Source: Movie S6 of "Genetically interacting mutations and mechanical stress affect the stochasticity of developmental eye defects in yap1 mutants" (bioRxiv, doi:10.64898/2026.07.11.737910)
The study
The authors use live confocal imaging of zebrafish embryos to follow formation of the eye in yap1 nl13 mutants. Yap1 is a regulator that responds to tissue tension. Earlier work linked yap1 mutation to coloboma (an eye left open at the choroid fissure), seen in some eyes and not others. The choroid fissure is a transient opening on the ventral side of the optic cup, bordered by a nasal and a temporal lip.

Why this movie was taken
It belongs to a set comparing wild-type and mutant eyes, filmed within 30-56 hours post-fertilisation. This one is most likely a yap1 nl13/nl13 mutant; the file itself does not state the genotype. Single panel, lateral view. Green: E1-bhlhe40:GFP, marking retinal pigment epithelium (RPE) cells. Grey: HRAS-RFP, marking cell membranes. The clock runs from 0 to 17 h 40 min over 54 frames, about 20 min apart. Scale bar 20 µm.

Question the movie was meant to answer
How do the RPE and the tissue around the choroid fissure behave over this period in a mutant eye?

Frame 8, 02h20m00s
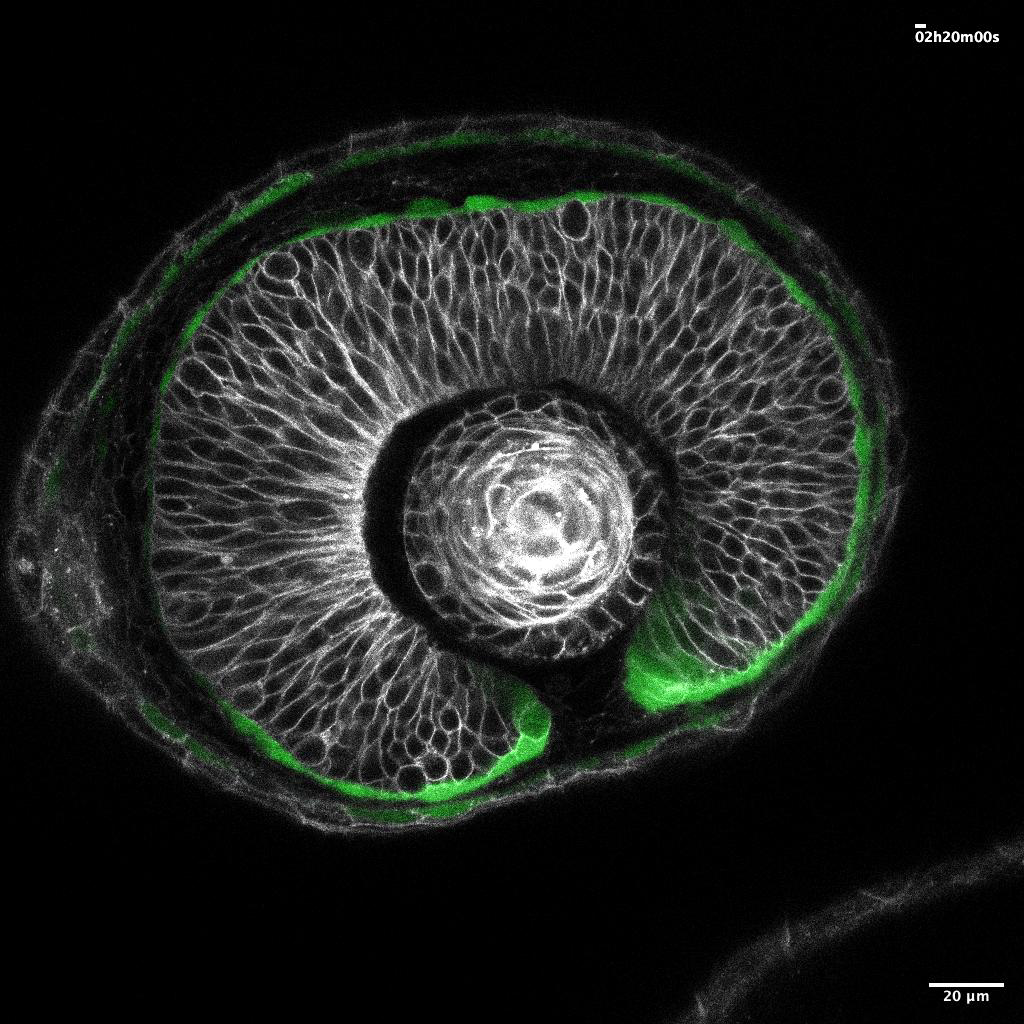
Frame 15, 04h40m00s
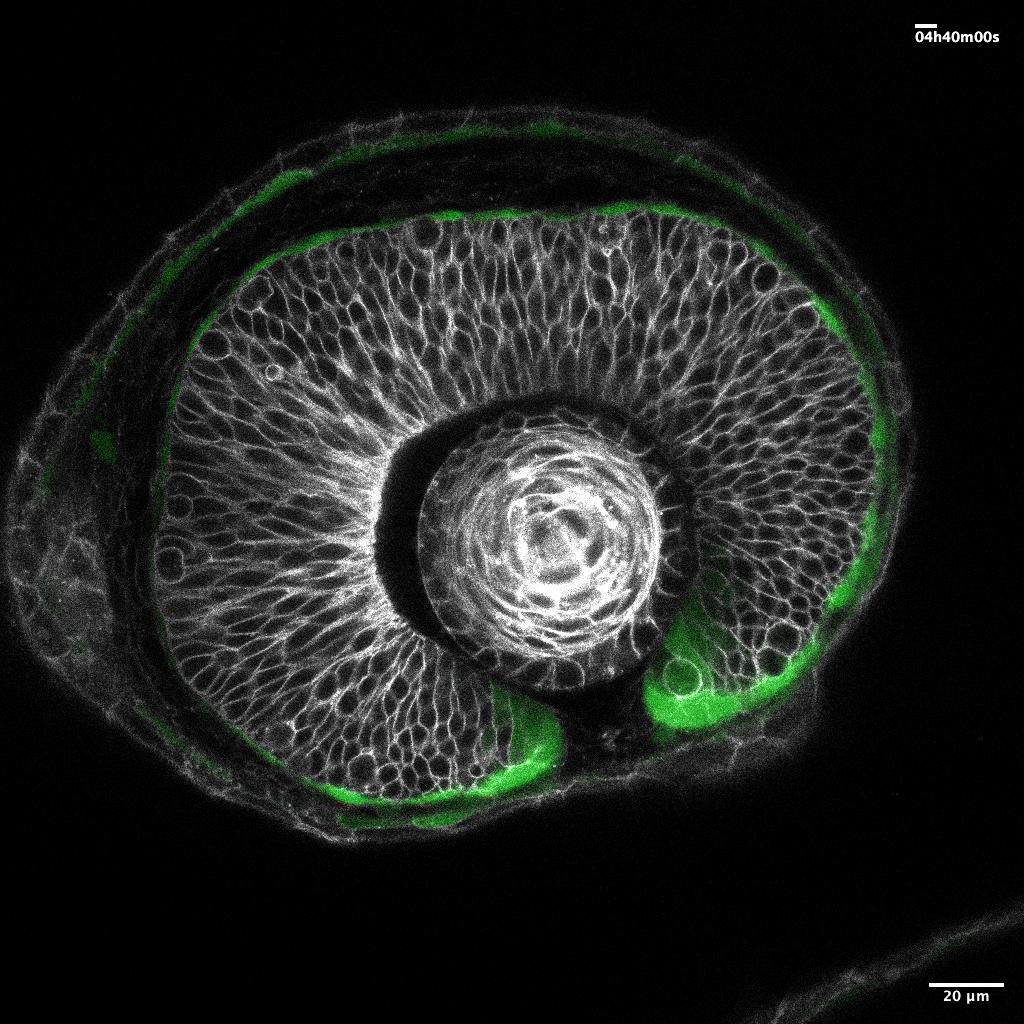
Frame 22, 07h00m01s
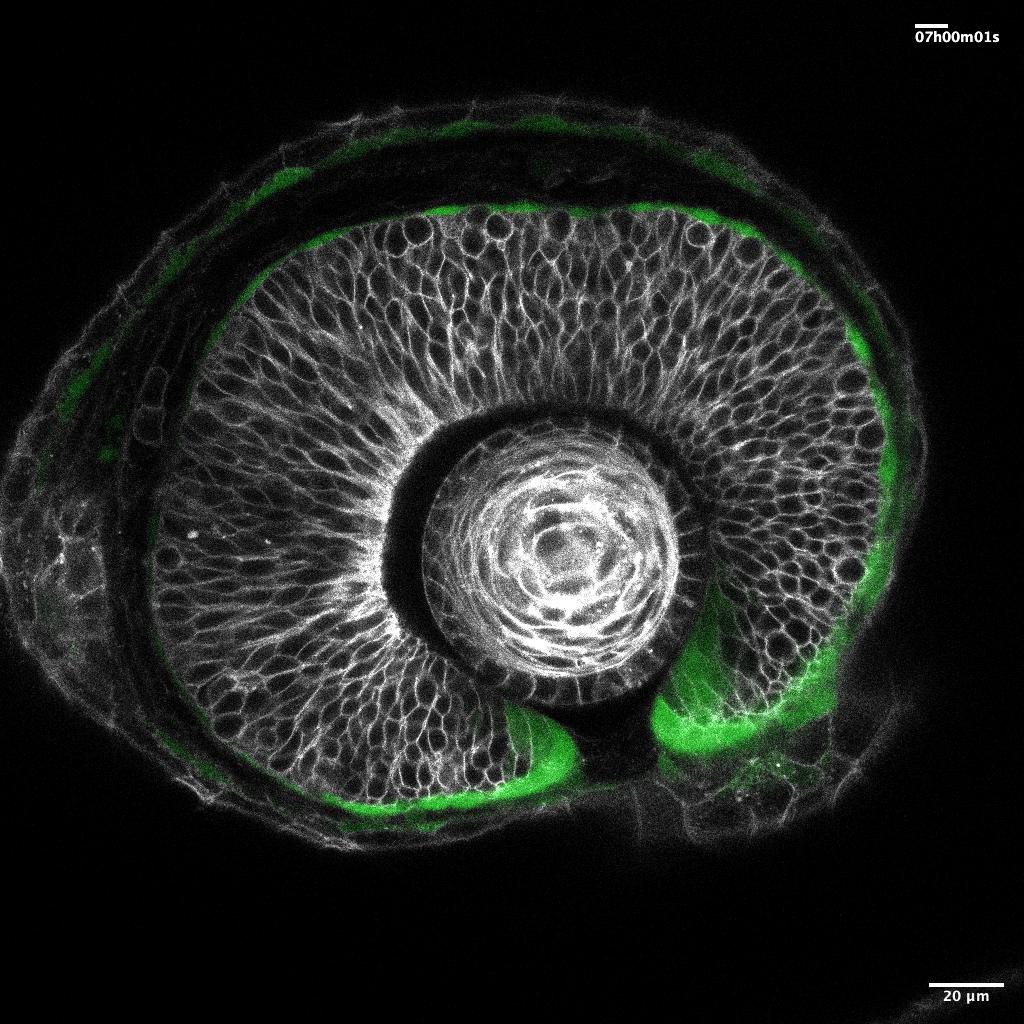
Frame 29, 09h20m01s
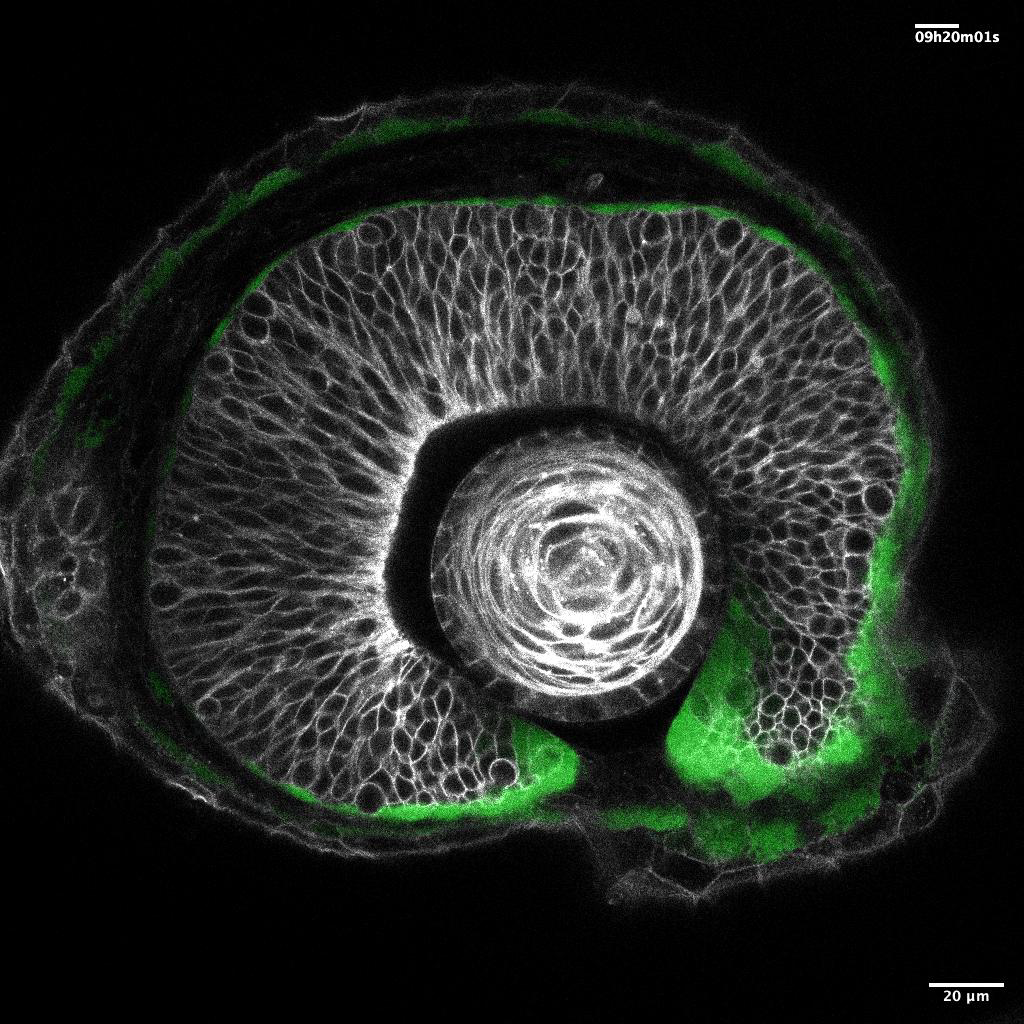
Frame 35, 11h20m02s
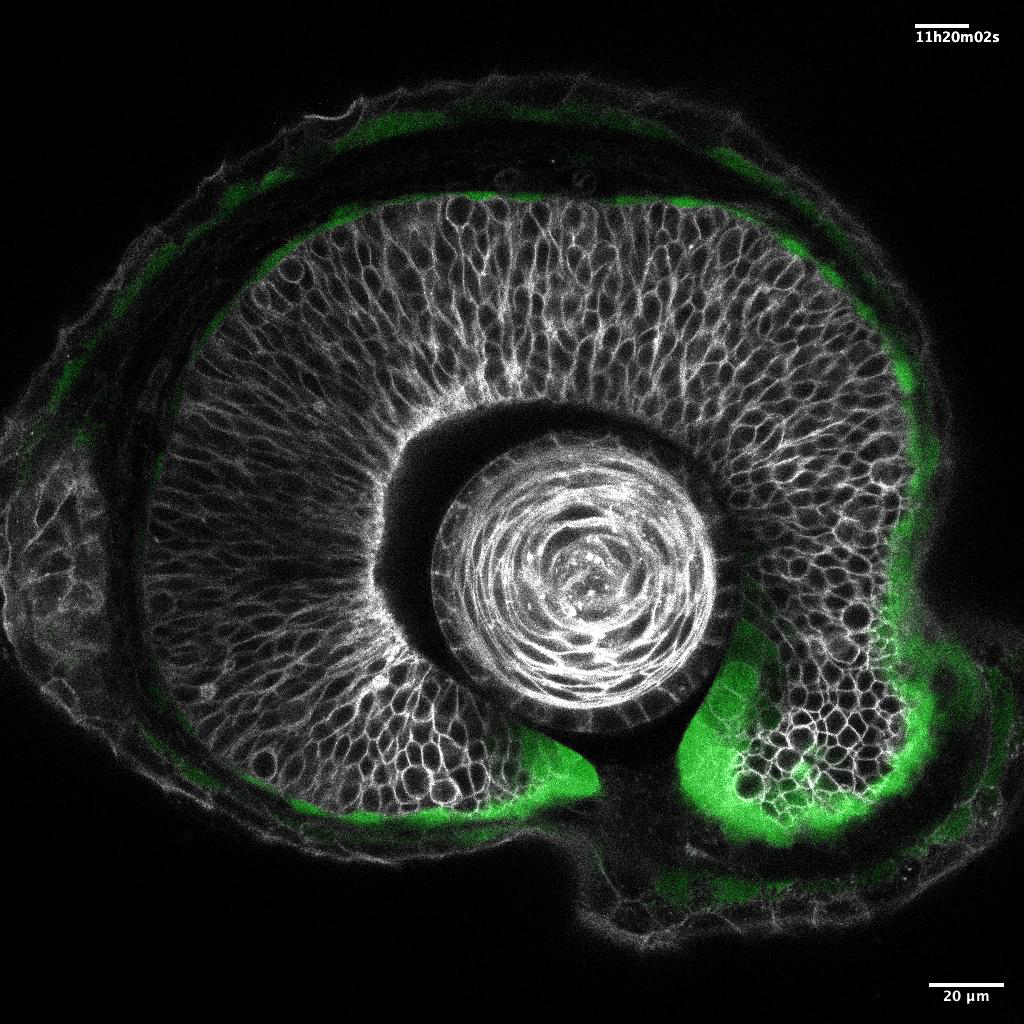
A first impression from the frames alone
Reporter-positive rim cells repeatedly round up as if dividing, which argues against a settled RPE identity. Seen: large round bhlhe40:GFP-positive profiles appear at the thinner lip at 02h20, 11h00 and 12h00, and at the thicker lip at 04h40 and as a side-by-side pair at 06h00; several are gone in the next frames. Established: in zebrafish, RPE spreads over the retina mainly by flattening, with little division. Inference: these dividing reporter-positive cells are more likely marginal-zone or uncommitted rim progenitors, so GFP coverage of the lips may not mean RPE coverage. A rim held in a proliferative state might delay fusion.

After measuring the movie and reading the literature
Green rim cells dividing resemble ordinary retinal-margin progenitors
Six faintly green cells at the edges of one mutant eye's ventral opening round up as if to divide; similar cells are seen in a normal eye, and both the reporter's activity at this margin and frequent division there are already published.

What cannot be tested comes first: these movies carry no chromatin or fate marker, so division and cell identity are inferred, and division rates cannot be compared between genotypes.

The first reader saw something real. All 6 cited round GFP-containing cells are present: three in the thin lip (frames 8, 34, 37) and three in the thick lip (frame 15, and a pair at 19). They measure 8.3-10.0 µm, close to the GFP-negative round cells of the retina (median 8.3 µm), and each is roundest at the cited frame. Two extra candidates, at frames 10 and 29, failed that test.

Their position is informative. Each lip has a bright outer band continuous with the flat RPE, and a dimmer inner zone of tall columnar cells continuous with neural retina. All 6 touch the bright band, which is the apical face where neuroepithelial cells divide. In 5 of 6 the GFP is 0.34-0.60 of the band; frame 34, at 0.76, is ambiguous. So for 5 of 6 a rim progenitor fits better than settled RPE. That applies only to the dim zone. Rounding by itself is a poor argument against RPE: bright-GFP round profiles occur in the RPE layer in S7 frames 2 and 8 and in wild-type frame 27.

It is not specific to the mutant. The wild-type eye of Movie S5, which closes its fissure, shows 7 GFP-dim round profiles in or beside its thick lip, and the second mutant, S7, shows them too. Three of the 12 wild-type automatic hits were false and two marginal, so I give no rates.

The source paper does not discuss these cells, but its Figure 3B t=0 shows the pair and Figure 5M,N shows the columnar green zone in both genotypes. Figures S3, S4 and 4 do not measure division.

The explanation is in print. The reporter's makers state that GFP starts in the ciliary marginal zone at 20-22 hpf, posterior more than anterior, and left that region out of their RPE measurements. Gestri et al. found that 17 of 19 tracked fissure cells divided, unlike RPE, and that fusion proceeded when division was blocked. This gives no support to a proliferative rim delaying fusion, though it does not test excess division.

What is left is a caution: in these three movies, green in the inner lip should not be read as RPE coverage. A nuclear marker with a marginal-zone label would decide.

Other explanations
1. RPE cells rounding or dividing (about 8% for the cited group; open for f34). For: three bright-GFP round profiles elsewhere, ratio 1.01-1.26 to the local band, in S7 f2, S7 f8 and wild-type S5 f27, and bulges in wild-type flank RPE at S5 f15-16, f18-19, f31-32. Against: 5 of 6 cited cells have clearly lower GFP and lie in columnar tissue. Flank bulges may be nuclei or overlap.
2. Rounding without mitosis, such as dying, extruding or cross-cut cells (about 5%). Against: smooth outline, size like the retinal round cells, no fragments. TUNEL at 26 hpf shows no excess death in yap1 mutants (Fig. S4), but that is earlier than most of this movie.
3. A yap1-specific proliferative rim that delays fusion (about 3%). Against: wild type has such cells (7 profiles), and in wild-type fish blocking division from 30 to 60 hpf did not stop fusion. That experiment tests whether division is needed, not whether excess division harms, so a rate effect stays untested.
4. GFP bleed-through from another plane (minor). Against: GFP follows cell outlines at f37 and an adjacent round cell at f9 has none; the thin lip at f34 is the least certain.

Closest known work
Nearest, both opened:
PMC5826230, Gestri et al. 2018: 17 of 19 fissure-targeted cells divided in 8-12 h movies, contrasted with RPE thought to have left the cell cycle; blocking division did not stop fusion. Same: dividing lip cells that do not behave as RPE. Differs: wild type, other labels.
PMC8530511, Moreno-Mármol et al. 2021: same reporter; GFP also in the CMZ from 20-22 hpf, excluded from their RPE measurements; low RPE BrdU uptake. Same: rim GFP is not all RPE. Differs: does not follow division of rim cells.
Also opened: PMC7215994, margin pioneer cells lack RPE markers and later join the neural retina.
Title/abstract only: PMC4582179, PMC4852496.
Left as new: only that these dividing cells carry dim E1-bhlhe40:GFP and are also seen in two yap1 mutant eyes; a direct consequence of the two papers together.

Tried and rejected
Automatic ring counts, GFP-dim against GFP-negative: 7:50 (main f1-24), 12:73 (wild type f1-32), 14:39 (S7 f1-18), plus bright 0, 1 and 2. Rejected as genotype rates: checking crops showed 3 of 12 wild-type dim hits outside the retina (f2, f22 at x=779, f28) and 2 barely above zero (f7, f11), leaving 7; in the main movie 2 of 7 (f1, f24) were not convincing lip cells; scaling, cut-off and area are not matched. At least 2 S7 dim hits (f15, f16) lie outside the retina range by position.
The f19 pair as daughters of one division: not accepted, since each is as large as a single round cell (9.2, 8.8 µm) and GFP differs (43, 60).
f10 and f29 as further examples: failed the transience test.
Comparison with neighbouring GFP: uninformative in thin-lip cells because the shell includes space outside the eye and negative retina; in the thick lip f19 it gave 43 inside against 49 around, i.e. not above neighbours.

